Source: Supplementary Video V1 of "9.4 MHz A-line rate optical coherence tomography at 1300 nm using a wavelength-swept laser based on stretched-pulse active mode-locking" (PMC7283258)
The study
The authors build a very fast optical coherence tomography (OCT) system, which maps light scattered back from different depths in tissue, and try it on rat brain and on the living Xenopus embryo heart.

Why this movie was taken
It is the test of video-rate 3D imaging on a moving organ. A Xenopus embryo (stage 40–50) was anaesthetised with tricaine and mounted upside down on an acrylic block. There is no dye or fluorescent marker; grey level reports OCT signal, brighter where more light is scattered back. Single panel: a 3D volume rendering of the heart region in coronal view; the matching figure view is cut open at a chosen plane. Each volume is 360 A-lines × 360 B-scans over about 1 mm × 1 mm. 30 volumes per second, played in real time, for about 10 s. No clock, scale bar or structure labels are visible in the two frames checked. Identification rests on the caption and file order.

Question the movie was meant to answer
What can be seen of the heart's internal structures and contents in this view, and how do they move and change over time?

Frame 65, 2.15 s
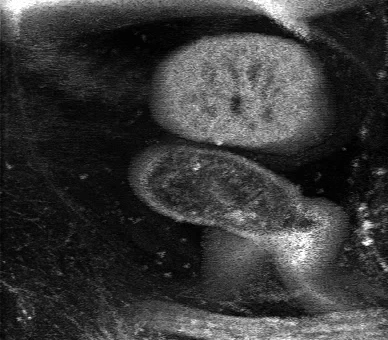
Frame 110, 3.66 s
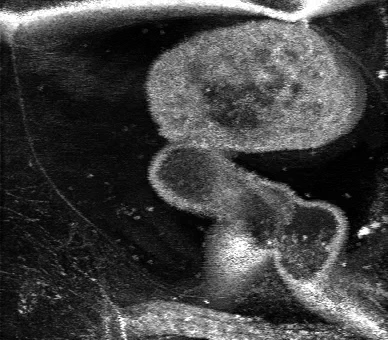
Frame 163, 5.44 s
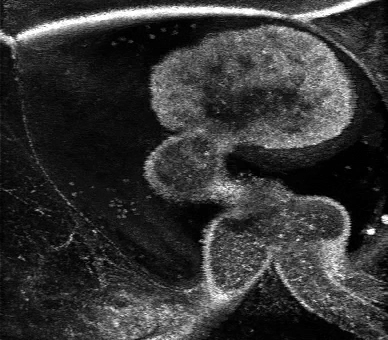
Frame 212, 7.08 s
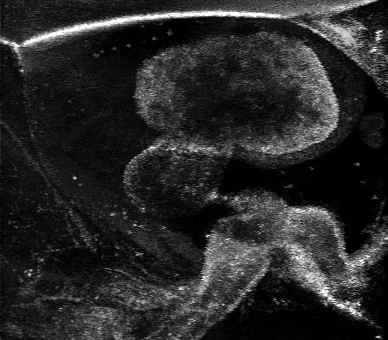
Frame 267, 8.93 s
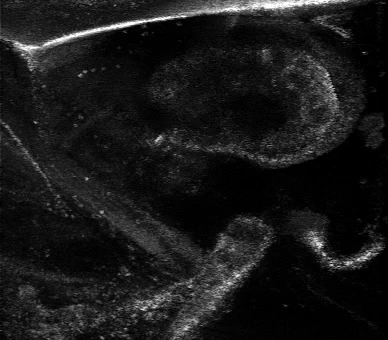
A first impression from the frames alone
A thin partition seems to reach the truncal fork in the filled or refilling phase and is not seen at the contracted-phase times. Seen: at 4.56 and 5.13 s a thin beaded line runs from the conus end to the crotch, so the two branches look separated. At 4.83 and 5.40 s, with the ventricle small, speckled contents run across that place without a clear line. The notes call the line a possible leaflet. That it ends at the crotch suggests an alternative: a short truncal septum, or closed leaflets meeting it, which would split the outflow to the two sides. Adult amphibians have conal and truncal partitions that steer blood. Whether one exists at this stage is inference. The line may be lost through blur or tilt instead of opening.

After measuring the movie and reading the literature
The 'partition' is probably the tadpole's outflow valve closing
In one beating tadpole heart, a thin line across the outflow vessel strengthens once per beat, around the time the ventricle is largest, and weakens when it is small; it is most likely the already labelled spiral valve closing, not a separate wall that splits blood between the two arteries.

The test that would settle this, reslicing several beats at one fixed depth, cannot be run: raw volumes are not supplied and the cutting plane sinks throughout. Everything here comes from one embryo.

The first reader saw a thin line from the conus end to the fork of the truncal arteries when the ventricle is large, and suggested a partition steering blood to the two sides.

The line is partly there. The heart beats at 2.2-2.3 Hz. In the coronal movie a leaflet hanging from the outer wall has higher contrast in the closed phase than in the following open phase in 5 of 5 beats. A fainter track from its tip towards the fork exceeds every shifted control in 4 of 5 closed phases and 0 of 5 open phases. A single continuous membrane is not shown: at 4.6 s the tip and a spike on the fork are separate, with a weak beaded stretch between. Absence in the open phase is less certain, because moving blood raises the background, and one open phase (145-147) keeps clear leaflet contrast.

The other movies, cut from the same data, bear on what it is. By eye, the sagittal view shows a thin sheet across the whole lumen between conus and truncus in 2 of 2 closed phases, broken or lost in 2 of 2 open phases. The axial view shows it as an arc. A sheet across the flow that opens each beat is a valve; a septum would lie along the flow and persist. My sagittal measurements were weaker than the eye: the averaged profile had a clear peak in 1 of 2 closed phases, and the automatic score failed. A persistent septum does exist nearby, in 24 of 24 axial frames, but it lies within one branch and is a different structure.

The paper labels this place 'spiral valve' in Figure 5 and says its dynamics were clearly visualised. An earlier OCT study of Xenopus tadpoles (PMC5307353) states that the spiral valve splits flow in systole and seals in diastole. The timing fits only roughly: here the line lasts until about 0.3 of a beat after the ventricular maximum, when the measured area is already falling. Delay through the conus could explain that, but was not tested; nor was flow.

I judge the line to be the closed spiral valve seen obliquely, about 80% likely. The pixels show a beat-locked leaflet; that it seals, and that the beads are its margin, are inferences. The partition reading is not supported, though a small spike on the fork touched by the valve's edge is not excluded.

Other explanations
1. Short truncal septum continuous with the crotch, splitting right from left outflow (about 8%). For: a spike stands on the crotch at 140-142; the gap track beats controls in 4 of 5 closed phases. Against: the track beats all controls in 0 of 5 open phases, unlike a fixed wall, though speckle could hide it; V3 shows a sheet across the flow axis; V2 199-207 has a wide opening between left and right lumens with at most a faint band, solid only from about 212-213 (by eye).
2. Blood cells collected along cell-poor pockets, for the lower stretch (about 10%). For: the pocket beside the line darkens and smooths when closed in the first two beats (mean 41 and 46, sd 7, against 61 and 60, sd 14-15). Against: darkening of the mean is weak in the third (54 v 57), gone in the fourth (61 v 61) and reversed in the fifth (73 v 64), so the pocket itself is not consistent; the track recurs in one place in 4 of 5 beats.
3. A different ridge nearby. V3 163-170 has a spike with a free tip on the truncal floor, seemingly lower at 172-177 (plane moves, threshold failed at 179). V2 199-222 shows a septum walling off a lower channel in the right-of-image branch in 24 of 24 frames, so at all phases. It is persistent and divides channels within one branch, so it does not match the reported line. Its identity is untested.
4. Blur, tilt or plane motion (about 2% as sole cause). It contributes, but 5 of 5 alternations at beat frequency are not explained by a steadily sinking plane.

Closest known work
PMC7283258 (source; opened in passages): labels the structure spiral valve and mentions its dynamics; nothing about a line reaching the crotch.
PMC5307353 (nearest other paper; opened in passages; Xenopus tropicalis, stage 46, OCT): the spiral valve splits flow in the truncus in systole and makes a tight seal in diastole; the truncus then divides into right and left arteries. Same: structure, place, method, opening and closing. Differs: plane views, not volumes; nothing on the leaflet tip meeting the fork. Left as new: only the possible contact of tip and fork, which is not shown here.
PMC12558079 (opened by keyword: only a reference to a Bufo conus paper). PMC13260624 (opened by keyword: no match). The Bufo paper itself was not found.

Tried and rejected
First V1 ridge search: the lower window included the crotch tip, so its high score was partly wall; redone two-sided with crotch excluded. Automatic V3 ridge score: no phase separation, no gain over controls. V3 averaged profile: supports the sheet in 1 of 2 closed phases. V3 ridge-top row: failed at frame 179 and confounded by the moving plane. Cell-poor pocket as a phase marker: held in the first two beats only. Duplicates: none. Ten literature searches, most returning clinical truncus arteriosus; one guessed PMC id was an unrelated paper.

